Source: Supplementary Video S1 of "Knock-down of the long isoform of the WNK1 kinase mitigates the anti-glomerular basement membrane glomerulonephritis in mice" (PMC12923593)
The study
The authors examine the long isoform of the kinase WNK1 (L-WNK1) in the kidney glomerulus, using mice with reduced WNK1 in a model of crescentic glomerulonephritis, and cultured glomerular cells treated with the WNK kinase inhibitor WNK463.

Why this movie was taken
It is a wound-healing assay on the human podocyte cell line AB8/13. Cells were grown in 96-well plates, differentiated for 14 days at 37 °C, wounded with a 96-pin tool, washed, then kept in medium with DMSO (control; left panel, A) or 1 µM WNK463 (right panel, B). Imaging is label-free phase contrast on an IncuCyte S3, with no fluorescent marker. The blue line drawn on each panel represents the initial wound. Images were taken every 2 h for about 72 h; a clock is printed at the lower right of each panel. Scale bar 600 µm; each field is labelled 1.46 x 1.97 mm.

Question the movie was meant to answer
Does inhibiting WNK kinase activity affect how podocytes move into a wound over three days, and if so, how?

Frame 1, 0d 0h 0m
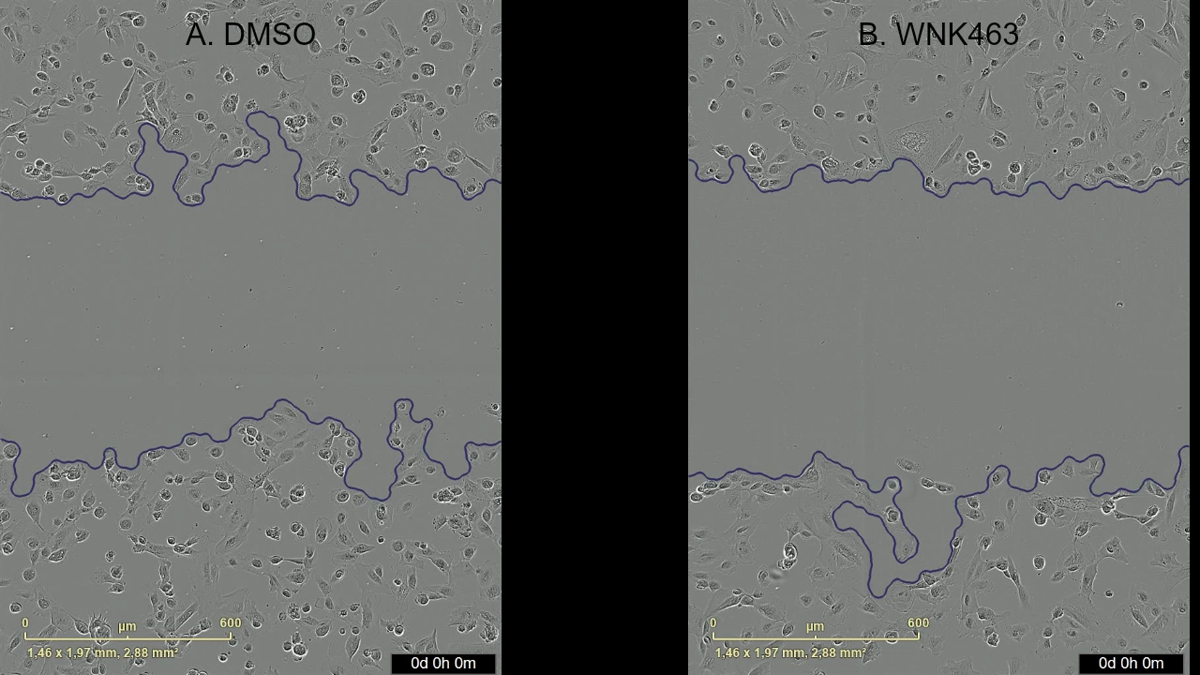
These are human podocytes, the cells that in the glomerulus wrap capillaries with interlocking foot processes and help form the filtration barrier. AB8/13 cells carry a temperature-sensitive SV40 T antigen, so two weeks at 37 °C should have largely withdrawn them from division, leaving migration as the main expected way to fill the gap. To move, a podocyte must extend an actin-driven lamellipodium, grip the matrix through integrin adhesions and retract its rear. In other cells, WNK kinases sense chloride and osmotic state and act through SPAK/OSR1 on Na-K-Cl and K-Cl cotransporters, linking ion and water flux to cell volume and movement. WNK463 blocks the catalytic activity of all four WNKs, so it tests the kinase family rather than WNK1 alone.

At time zero the podocytes border an essentially bare strip and have not yet invaded it. The exception is three treated cells, one of them broad, that lie just outside the line at the mouth of the lower notch; the scrape left them there, so they must not later be counted as migrants. Both populations are subconfluent, mixing flattened polygonal or spindle-shaped cells with compact, phase-bright ones, some probably stressed or loosely attached after scraping. With so much space between neighbours, they will probably advance as individuals or loose groups rather than a tight sheet. The treated cells face a wider gap, roughly 0.86 versus 0.74 mm, so advance from each initial edge will be a fairer comparison than closure alone.

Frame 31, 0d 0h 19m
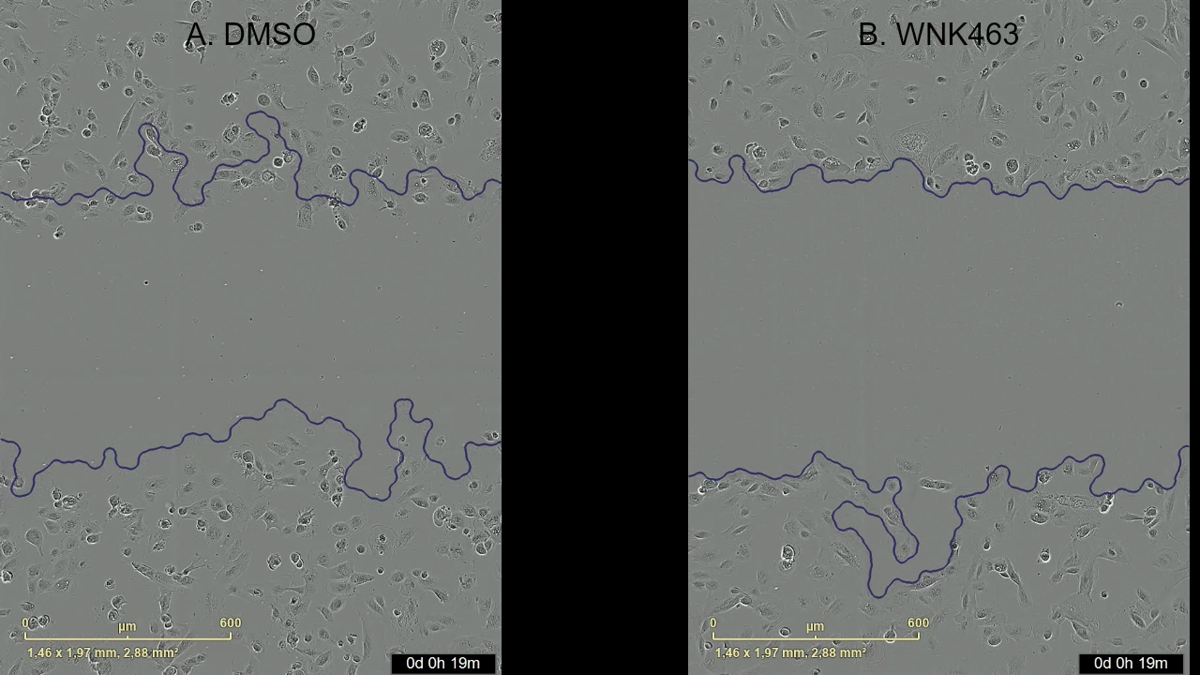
Neither podocyte population has yet begun a convincing advance into the wound. The control cells seem to cross the upper boundary, but those at the lower border have retreated from theirs by a similar distance in the same direction. Debris on the bare surface has moved with them by about 80–100 µm, and recognisable cell pairs keep their spacing. The field was therefore displaced relative to the drawn line. Real migration would send the two fronts toward each other, and this distance in 19 minutes would imply roughly 250–300 µm/h, far too fast for adherent podocytes.

The WNK463-treated podocytes largely stay at their original boundary. A few near the lower notch look flatter or more elongated, probably respreading and rebuilding adhesions after the scrape. This early lag says nothing yet about WNK activity. From here, control advance is best judged from gap width or averaged over both borders, since the line there is offset.

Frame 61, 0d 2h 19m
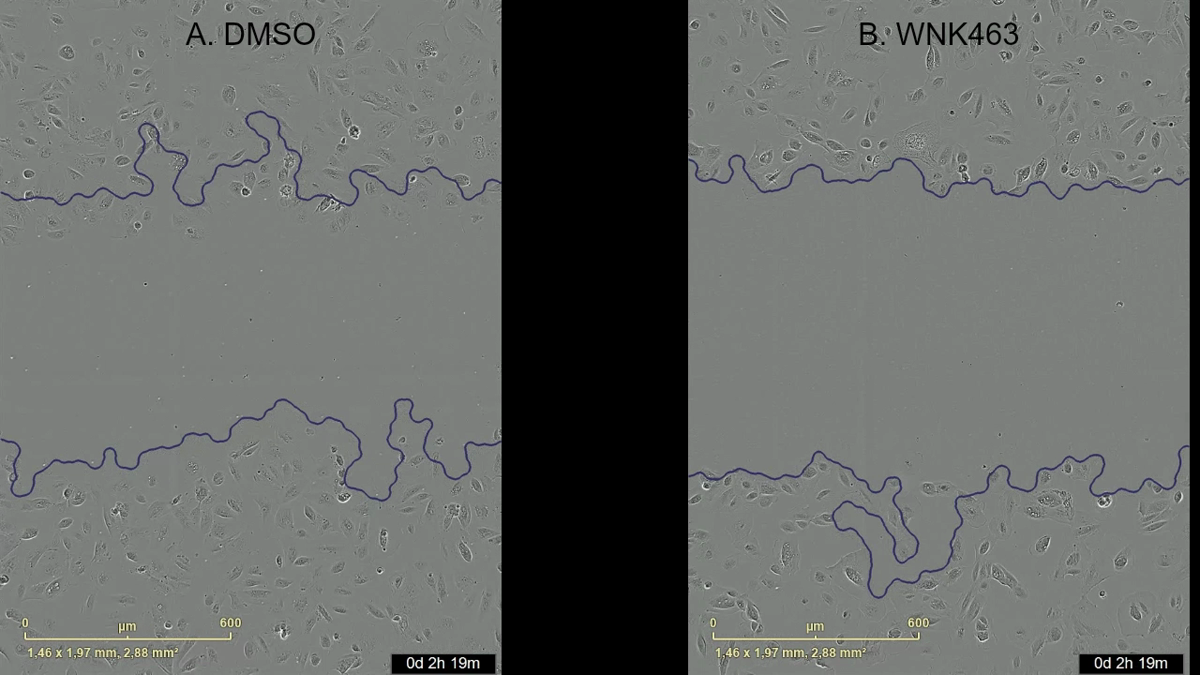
The control podocytes are mainly recovering their grip on the substrate, with little migration yet. Many compact, phase-bright cells have given way to flatter, fainter ones, including thin, spread cells along the upper front. Respreading fits this: actin-driven protrusions widen the cell and new integrin adhesions hold it down. Some bright cells may instead have died or detached, and a focus change could add to the lower contrast.

Debris in the control gap now holds its position, so the field has not shifted again. Against it, the control fronts have advanced by at most a few tens of micrometres, about a cell length or less, and the gap remains open.

The WNK463-treated podocytes also remain attached and change shape, with some in the lower notch looking rounder or more oval, but their upper front still sits near its starting line. They began with fewer bright cells, so the stronger flattening in control cannot yet be credited to WNK activity.

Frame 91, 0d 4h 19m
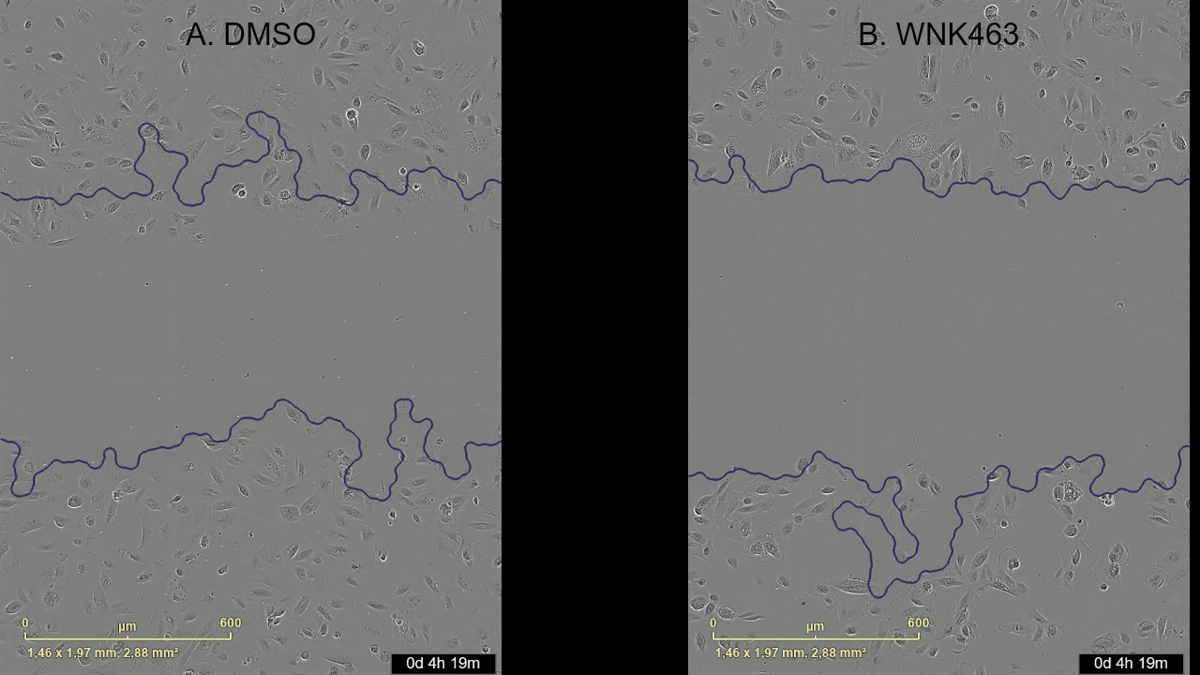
The control podocytes are starting to shift from respreading to crawling, though only some of the edge cells have done so. Along the lower border, a few flattened or spindle-shaped cells now lie about 40–60 µm further into the gap, while debris on the bare surface has stayed put. That is roughly 20–30 µm/h, a plausible pace for single-cell crawling by lamellipodial protrusion and rear retraction. The leading cells of the upper front have hardly advanced. Behind them, a compact clump has loosened and flattened, so adhesion is still being rebuilt there. Gaps remain between leaders and neighbours, supporting movement as individuals rather than a sheet.

The WNK463-treated podocytes also remain attached and change shape, with several near the edges more elongated, but neither front clearly crosses its line. A compact, bright, granular cluster at the lower border may be rounded or stressed cells. Control may be leading slightly, but a few cells over two hours cannot establish a WNK effect.

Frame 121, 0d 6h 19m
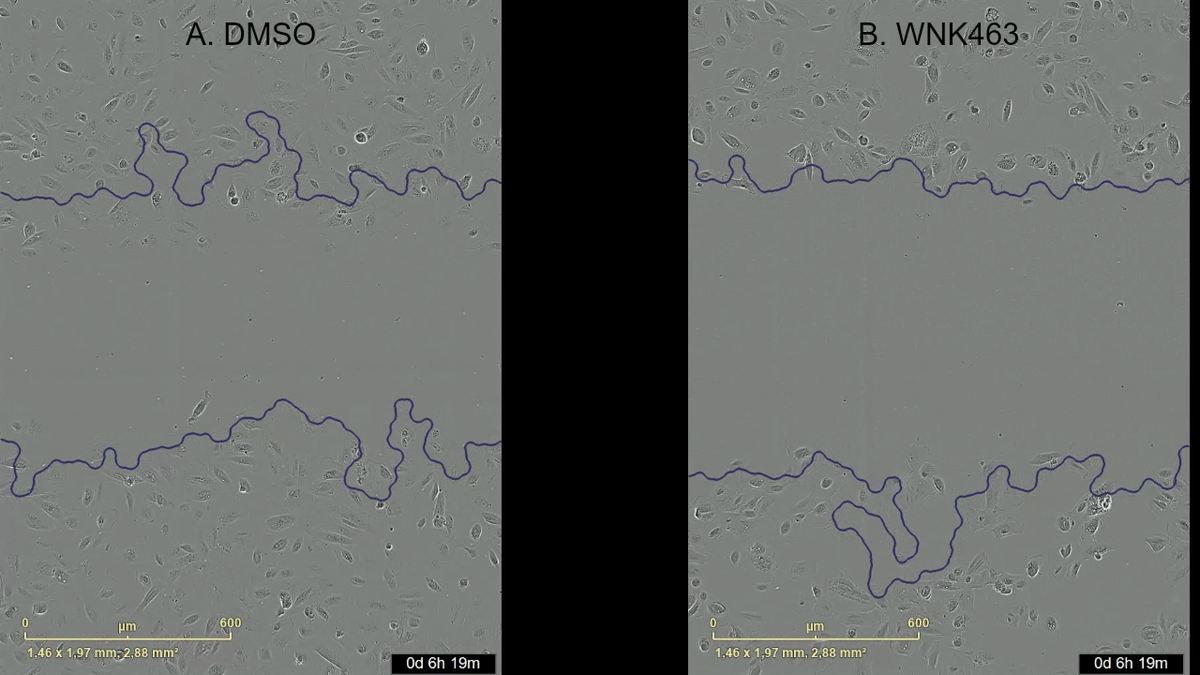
The control podocytes are now crawling, led by single cells. A spindle-shaped cell stands alone in the gap beyond the lower border, while debris on the bare surface has held its position. If it is the cell that sat on the line just below two hours ago, it moved about 100 µm, or roughly 50 µm/h; the two-hour sampling leaves its identity uncertain. Its elongated, isolated body fits a leader with a protruding front and trailing rear, free of neighbours. The upper front is slower: recognisable leading cells gained only about 10–40 µm. This spread suggests that readiness to polarise differs between cells.

The WNK463-treated podocytes are still changing shape but have made no clear advance. Several near the upper border look compact and oval, and a cluster at the lower border has partly loosened, so the cells remain active. Reduced polarisation or protrusion under WNK inhibition is possible, but one fast control cell could exaggerate the difference.

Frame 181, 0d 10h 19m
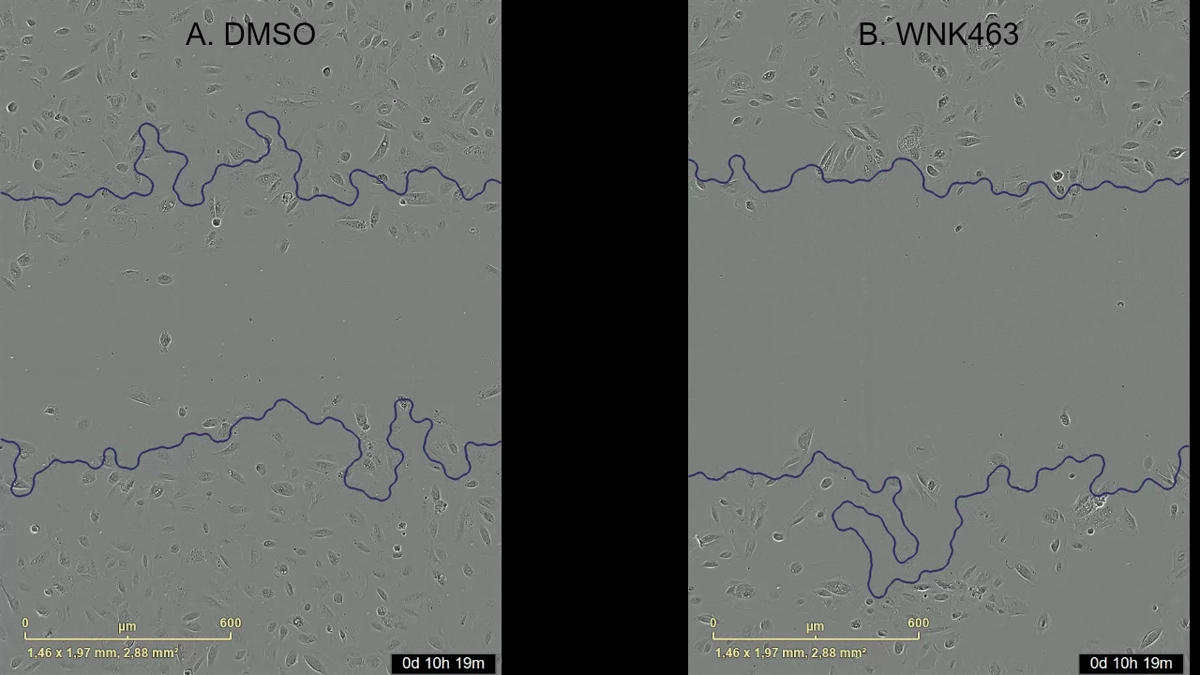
The control podocytes are now invading from both sides, still as separate cells. The apparent lower-border leader rounded up and is now oval with tapered ends, having covered about 220 µm in four hours. Most of that came in the first two, so its average of about 55 µm/h hides a burst and a slowdown, as expected when protrusion and adhesion turn over unevenly. Other cells from the upper front have reached well into the gap, and one near that edge has a very broad, thin lamella, probably an actin-rich sheet.

The WNK463-treated podocytes have begun to move as well, in small numbers from both sides. One crossed the lower border and now lies about 100 µm beyond it, crawling at roughly 35–40 µm/h; a spindle straddles that border elsewhere. At the upper edge a few cells sit some 40–110 µm past the line, and a group behind it has elongated toward the wound. WNK activity is therefore not strictly required for polarising or crawling. A broad cell off the lower notch has hardly moved and is probably one of those left outside the line by the scrape. Treated cells cover only about a third as much of their gap as control cells, which could mean delayed, slower or less frequent migration.

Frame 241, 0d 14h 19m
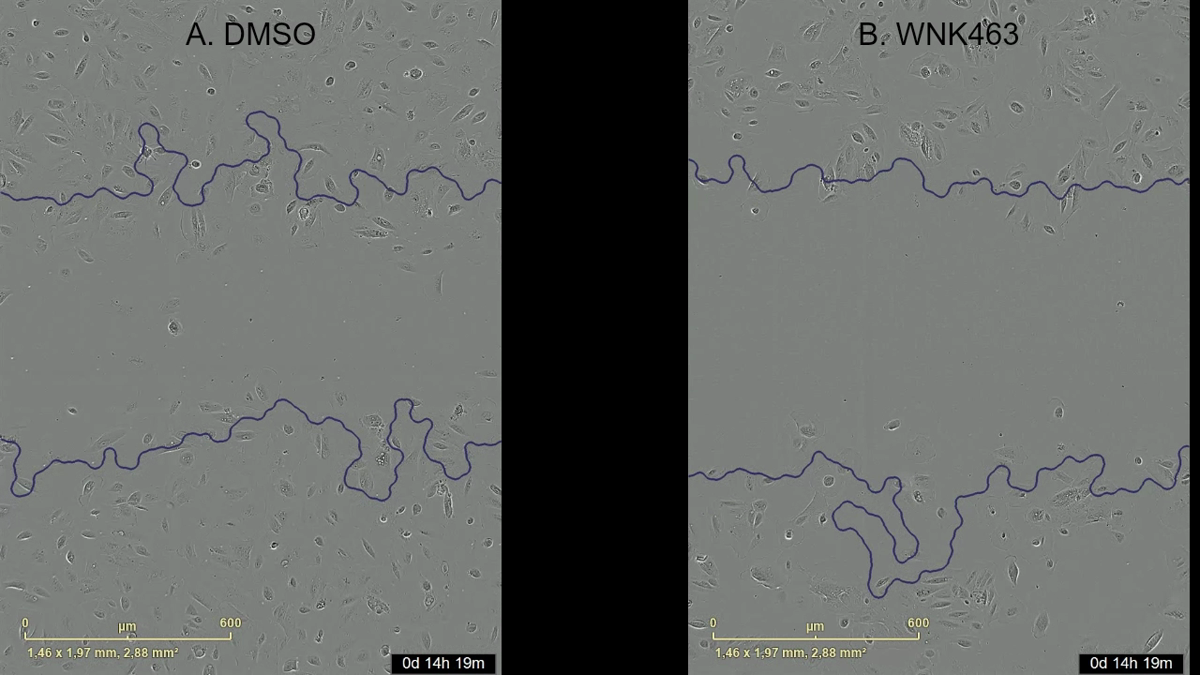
The control podocytes are still invading as separate cells, through repeated spreading and rounding instead of steady gliding. The leader in mid-gap flattened into a broad, slanted shape, then drew back into a compact body, for a net gain of only about 50 µm (12–14 µm/h). Its adhesions probably formed and released without a lasting front-to-rear polarity. More cells from the upper front now occupy the gap, some of them aligned across it and one spindle apparently moving sideways, so open space permits entry without imposing a fixed direction.

The WNK463-treated podocytes keep entering from both sides in small numbers, which strengthens the case that WNK activity is not essential for crawling. At the upper edge, spindle-shaped cells have replaced a rounded cell on the line, the foremost about 100 µm into the gap. A lower invader shifted only about 20 µm, while another cell appears farther in, its origin uncertain, and the broad cell off the lower notch again kept its place. Most of the treated gap remains empty, so fewer entries, a later start or slower crawling could explain the difference, but complete arrest could not.

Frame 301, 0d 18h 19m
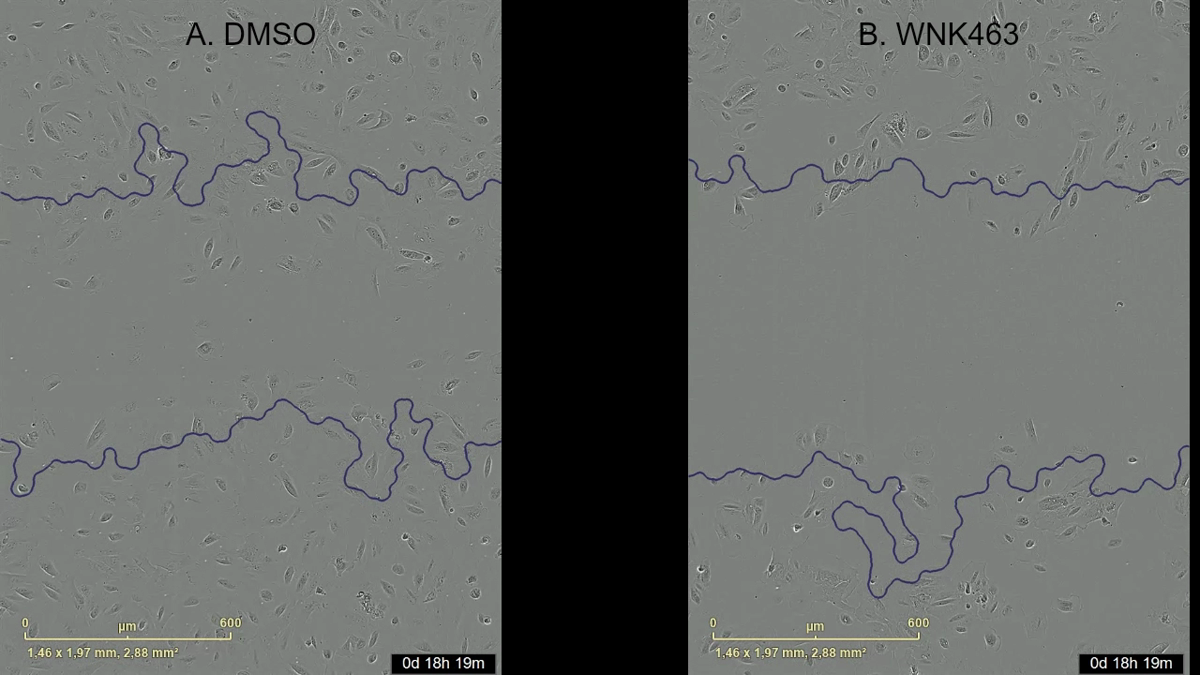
The control podocytes are dispersing into open space more than marching across it. The mid-gap leader, if followed correctly, changed from compact to spindle-shaped to broadly spread while moving about 110 µm, mostly sideways and partly back toward the lower border it came from. The spindle off the upper front travelled some 180 µm along the gap with almost no net advance, while a neighbour moved about 150 µm obliquely inward. Protrusion therefore seems to re-form on different sides of the cell. Filling probably comes from many wandering cells spreading out of crowded areas, and more now lie beyond both borders.

The WNK463-treated podocytes still elongate and cross the upper line, but the foremost remain about 100 µm in. Near the lower border, a probable invader shifted sideways and slightly back. Most treated cells, behind the borders as well as inside them, lie close to where they were two hours before, whereas most control cells have left their places. A thin spindle just inside the upper line and the broad cell off the lower notch have hardly shifted. WNK inhibition thus seems to slow the population while leaving a few cells able to crawl; the sparser lower edge also supplies fewer cells.

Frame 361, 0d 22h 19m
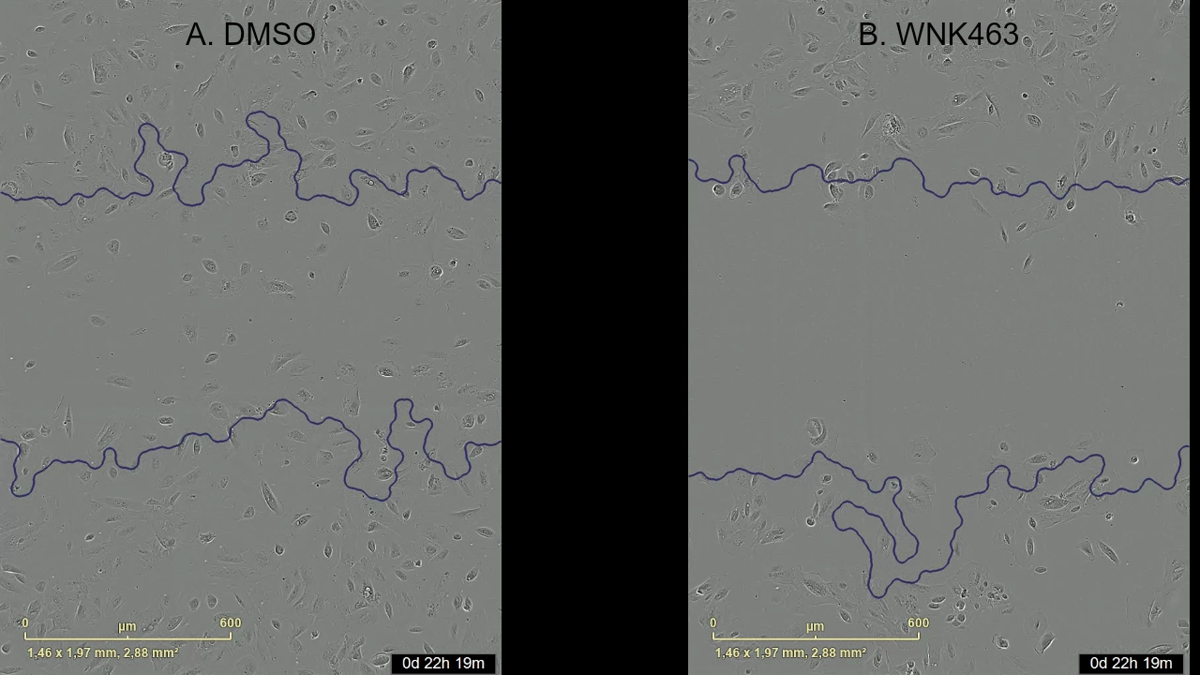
The control podocytes have now populated most of the gap as scattered single cells. Allowing for the offset of the drawn line, invaders lie up to about 260 µm past the upper starting edge, and more have crossed the lower one, leaving a largely empty middle strip only about 150 µm wide. Their routes still wander: the likely mid-gap leader rounded up while advancing about 70 µm, then may have turned back as a narrower cell. Repeated loss and renewal of polarity would explain this, with continued supply from behind doing the filling.

The WNK463-treated podocytes also push further in. The foremost upper cell, probably one of the earlier compact or spindle-shaped invaders, is now about 200 µm past its line. It probably gained most of this in a burst near 40 µm/h, then little more inward while shifting along the wound, though the identity is uncertain at two-hour steps. An inhibited cell can thus match control speed. The lower invaders gained nothing; one compacted and another apparently drew back, and the thin spindle inside the upper line stayed put. About 450 µm remains cell-free, pointing to rare entry and little movement in most cells, though sparse lower-edge cells may contribute.

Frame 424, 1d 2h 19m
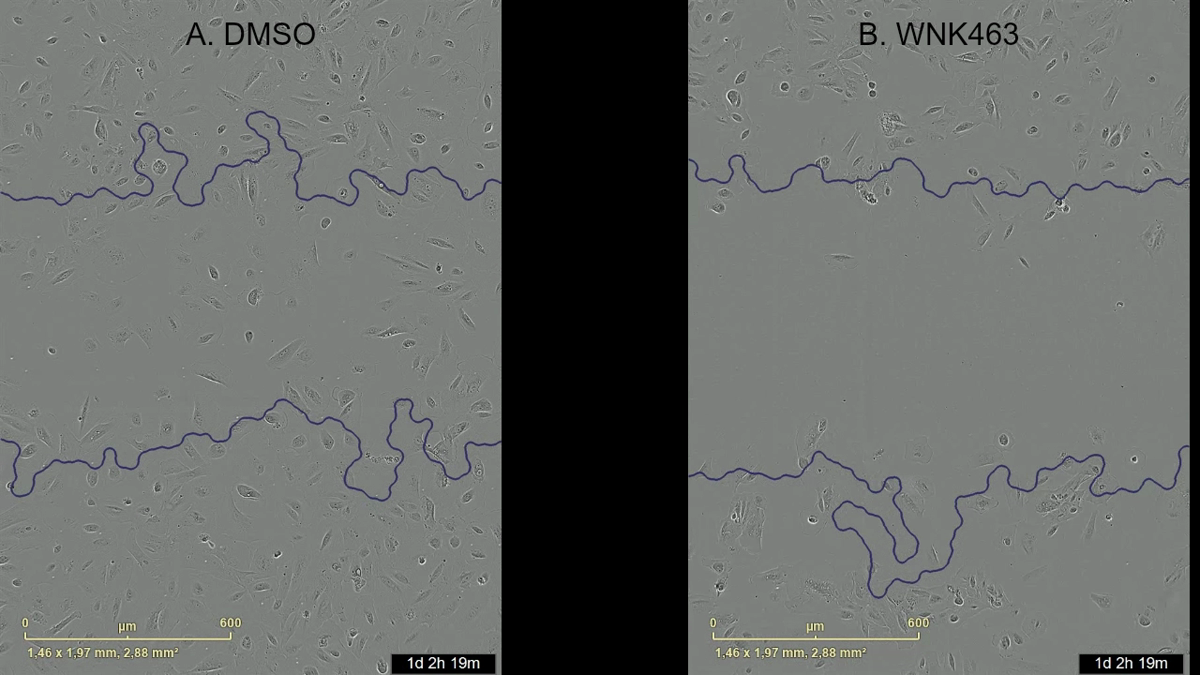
The control podocytes have broken up the last empty strip, and invaders from the two sides now intermingle in mid-gap with bare patches between them. More of these cells are spindles, but they point in different directions: some at the upper edge align across the wound, while several farther in lie along it. One broad cell near the lower border elongated almost in place, so acquiring polarity does not guarantee displacement. This supports filling by dispersal, with protrusions choosing varied axes and cells still feeding in from behind.

The WNK463-treated population has stalled, with cell cover of its gap near 7% and almost unchanged since about 12 h, while control cover has reached about 30%. A single cell still breaks away: a spindle from the upper edge, if followed correctly, moved about 150 µm inward in four hours, near 37 µm/h, and lies about 200 µm inside. The earlier foremost cell stayed level with it, without gain. At the lower border, the invader narrowed from a spread shape without clear gain. The thin spindle inside the upper line and isolated cells beyond the lower border have kept their places. About 450 µm remains cell-free. Inhibited cells can polarise and enter, but most are nearly stationary. A bright, rounded pair on the upper line could be dividing, stressed or detaching.

